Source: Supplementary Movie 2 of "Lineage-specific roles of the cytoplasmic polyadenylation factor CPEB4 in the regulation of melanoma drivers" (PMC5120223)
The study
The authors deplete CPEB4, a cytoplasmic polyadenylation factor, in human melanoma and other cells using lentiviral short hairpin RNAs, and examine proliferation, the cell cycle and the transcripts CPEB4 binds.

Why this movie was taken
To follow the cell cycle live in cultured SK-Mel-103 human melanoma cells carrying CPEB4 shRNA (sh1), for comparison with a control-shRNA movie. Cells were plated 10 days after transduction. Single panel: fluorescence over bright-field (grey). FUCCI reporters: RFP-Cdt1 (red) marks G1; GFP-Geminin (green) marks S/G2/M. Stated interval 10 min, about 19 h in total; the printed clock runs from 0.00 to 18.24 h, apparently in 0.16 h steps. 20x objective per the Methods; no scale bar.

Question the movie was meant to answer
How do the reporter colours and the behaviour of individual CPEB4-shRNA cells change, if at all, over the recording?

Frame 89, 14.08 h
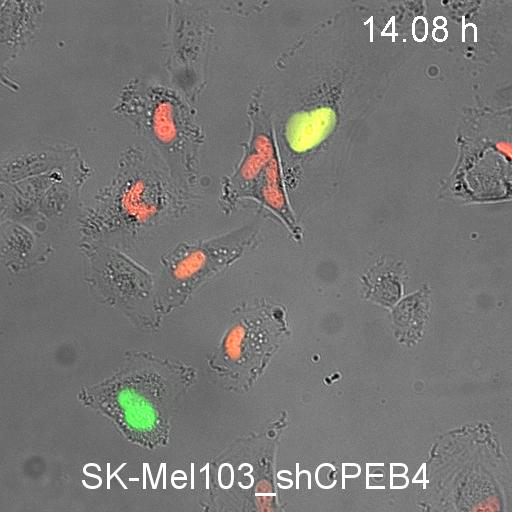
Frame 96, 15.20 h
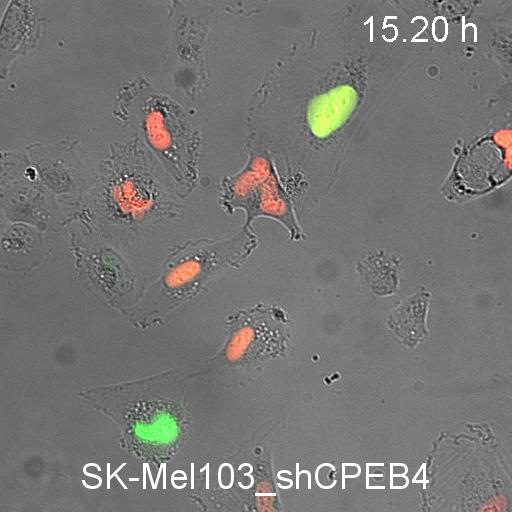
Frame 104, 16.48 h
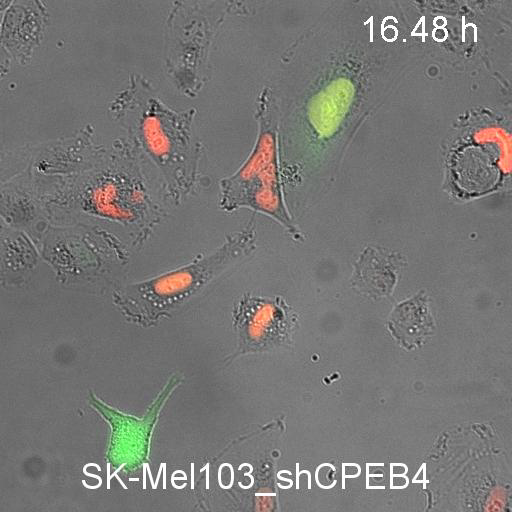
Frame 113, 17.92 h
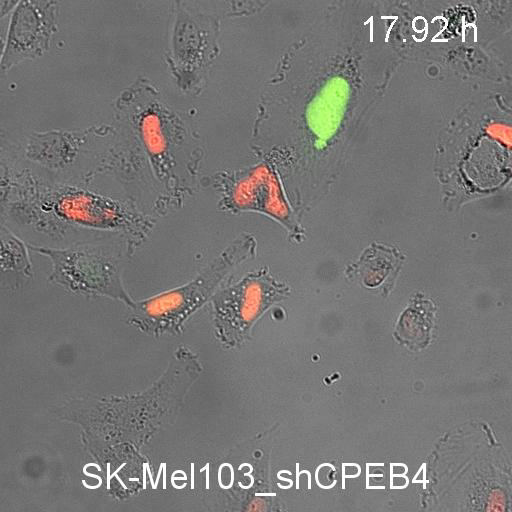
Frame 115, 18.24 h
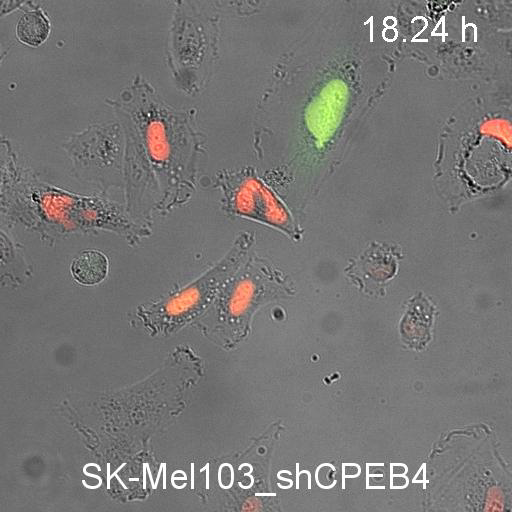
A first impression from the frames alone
Repeated leak-and-recover cycles of Geminin at one nuclear site, with a persistent bleb, during S/G2. Geminin enters the cytoplasm at 16.16 h, recovers by 16.32 h, leaks more from 16.48 to about 17.28 h, recovers by 17.76 h, and leaks again by 18.08 h. The nucleus keeps its outline, and a small knob stays at the end where the leak is centred. Interphase envelope rupture is known in cancer cells. Recurrence at one scar-like site within two hours, in a cell still finishing its G1/S reporter exchange, is unusual. Incomplete repair, a lamina gap at the bleb or renewed tension could each explain it.

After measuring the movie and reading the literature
A melanoma nucleus leaks repeatedly at one tip
In one flat melanoma cell, a nuclear marker protein spilled at least three times from one pointed end of the nucleus and largely went back, which looks like ordinary rupture and resealing of the nuclear envelope, and one control cell without CPEB4 depletion leaked in a similar way.

What could not be tested comes first: the movie carries no membrane, lamina, repair, DNA or force marker, so a hole, its repair and its cause are inferred. 

The leak itself is seen, in one nucleus. In the huge flat cell, GFP-Geminin stays in the nucleus until frame 101. In 102 a plume appears at the pointed lower pole, is nearly gone in 103, returns stronger in 104, rises again at 106, drains over 107-112 and bursts out again at 114, still out at the last frame. Summed cytoplasmic green goes from about -1.5k to 16k, about 0, 37k, 45k, 4k and 45k; nuclear green falls as it rises (r = -0.90). In all three separate onsets the plume is strongest at the lower tip. Three smooth red nuclei stay steady in these frames, although two irregular ones vary. 

Several measurements are less tidy. Nuclear green is clipped beforehand, so complete recovery cannot be claimed. Nuclear area falls during the long leak, but only loosely with leakage (r = -0.55, p 0.07), and red Cdt1 is not seen leaking. The first leak precedes the knob: there is a corner at 103 and a knob from 104. 106 may be a fluctuation of one poor seal. 

Interphase nuclear-envelope rupture with resealing is the best reading. Mitotic breakdown looks different: signal fills a rounding cell that divides. Tension is possible, since the nucleus enlarged and elongated beforehand, but this is one cell. 

CPEB4 loss is not shown to matter. Of 34 control green tracks, at least one, a nucleus with a spike at one end, leaks at frames 60-63, first at the spike (7.9 vs 1.5), and is back near baseline at 64. Earlier rises at 47 and 52 are weak and 47 is not localised. Here the spike came before the leak, the opposite order to the main cell. With 3 tracks in the CPEB4 movie and incomplete inspection of the control, no rate can be compared. 

The source paper's Figs 3 and 4, the passages read and the supplementary text do not report this. The nearest opened paper, PMC13761373, describes means of 2.2 to 4.6 ruptures per bleb and a minority in which rupture comes first; PMC4962089 describes repeated ruptures with recovery half-times of 13 or 67 min. What is left as new is the cell type and reporter. Recurrence at one site within two hours is ordinary; interest is low.

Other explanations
1) Focus, exposure or display artefact (<2%): three reference red nuclei are steady (128-133, 128-135, 124-132) and bright-field sharpness does not dip with leaks. Against this check: two irregular red nuclei vary more (91-116 and 90-108), without following the leak frames. The cytoplasm gains when the nucleus loses. 
2) Mitotic entry or abortive prophase (about 5%): in mitotic breakdown in both movies the signal fills a rounding cell which divides (lower-left cell in frames 101-111 of the supplied sheets; control cells). Here it returns and the nucleus stays flat. No DNA label; the third leak continues to the last frame, so its outcome is unknown. 
3) Regulated Geminin export (about 3%): hard to fit with onset at one tip and one-frame toggling, but the missing red co-leak leaves it a little room. 
4) One poor seal fluctuating in 104-110 versus several openings: unresolved at 10 min; 102 and 114 are separated by near-baseline frames. 
5) CPEB4-specific lamina weakness as a contributor (5% or less): untestable here and the control cell speaks against necessity. 
6) Pressing by the multilobed neighbour: it was closer at 72-78 without a leak.

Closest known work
Nearest: PMC13761373 (opened), NLS-GFP time-lapse in MEF and HT1080: more than one rupture per bleb (mean 2.2 in wild type, 4.6 with VPA), blebs lasting hours, bleb before rupture in over 80% with a Rupture-to-Bleb minority. Same: repeated leaks at a lasting bleb. Left as new here: only the cell type (SK-Mel-103, CPEB4 shRNA), Geminin as the reporter and a Geminin-positive cell; rupture-first order is already a published class. 
PMC4962089 (opened): repeated spontaneous ruptures in lamin A/C-deficient cells, recovery half-times 13 and 67 min, local nuclear contraction after severe ruptures. Differs in lamin defect. 
PMC9038926 (opened): melanoma nuclear rupture under mechanical load; differs in load and mostly fixed samples. 
Search abstracts only: PMC8657813, PMC8928808, PMC12933115, PMC5527285.

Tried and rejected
Focus or exposure artefact, with other nuclei as reference. Red co-leak: not found. Deflation with every leak: only loosely supported, so no longer claimed. Ring scans of both movies: the first, at a threshold of 3, missed the onset at 102; at 2 it is found. In the main movie the second long track is flagged at 80, 87, 95 and 96: not inspected frame by frame. Control hits followed up were mitotic cells, rounding neighbours, the giant cell before collapse, and the spiked nucleus. A possible red leak in the upper-left cell at 12-16 stays unassigned. No rupture rate per condition is offered.

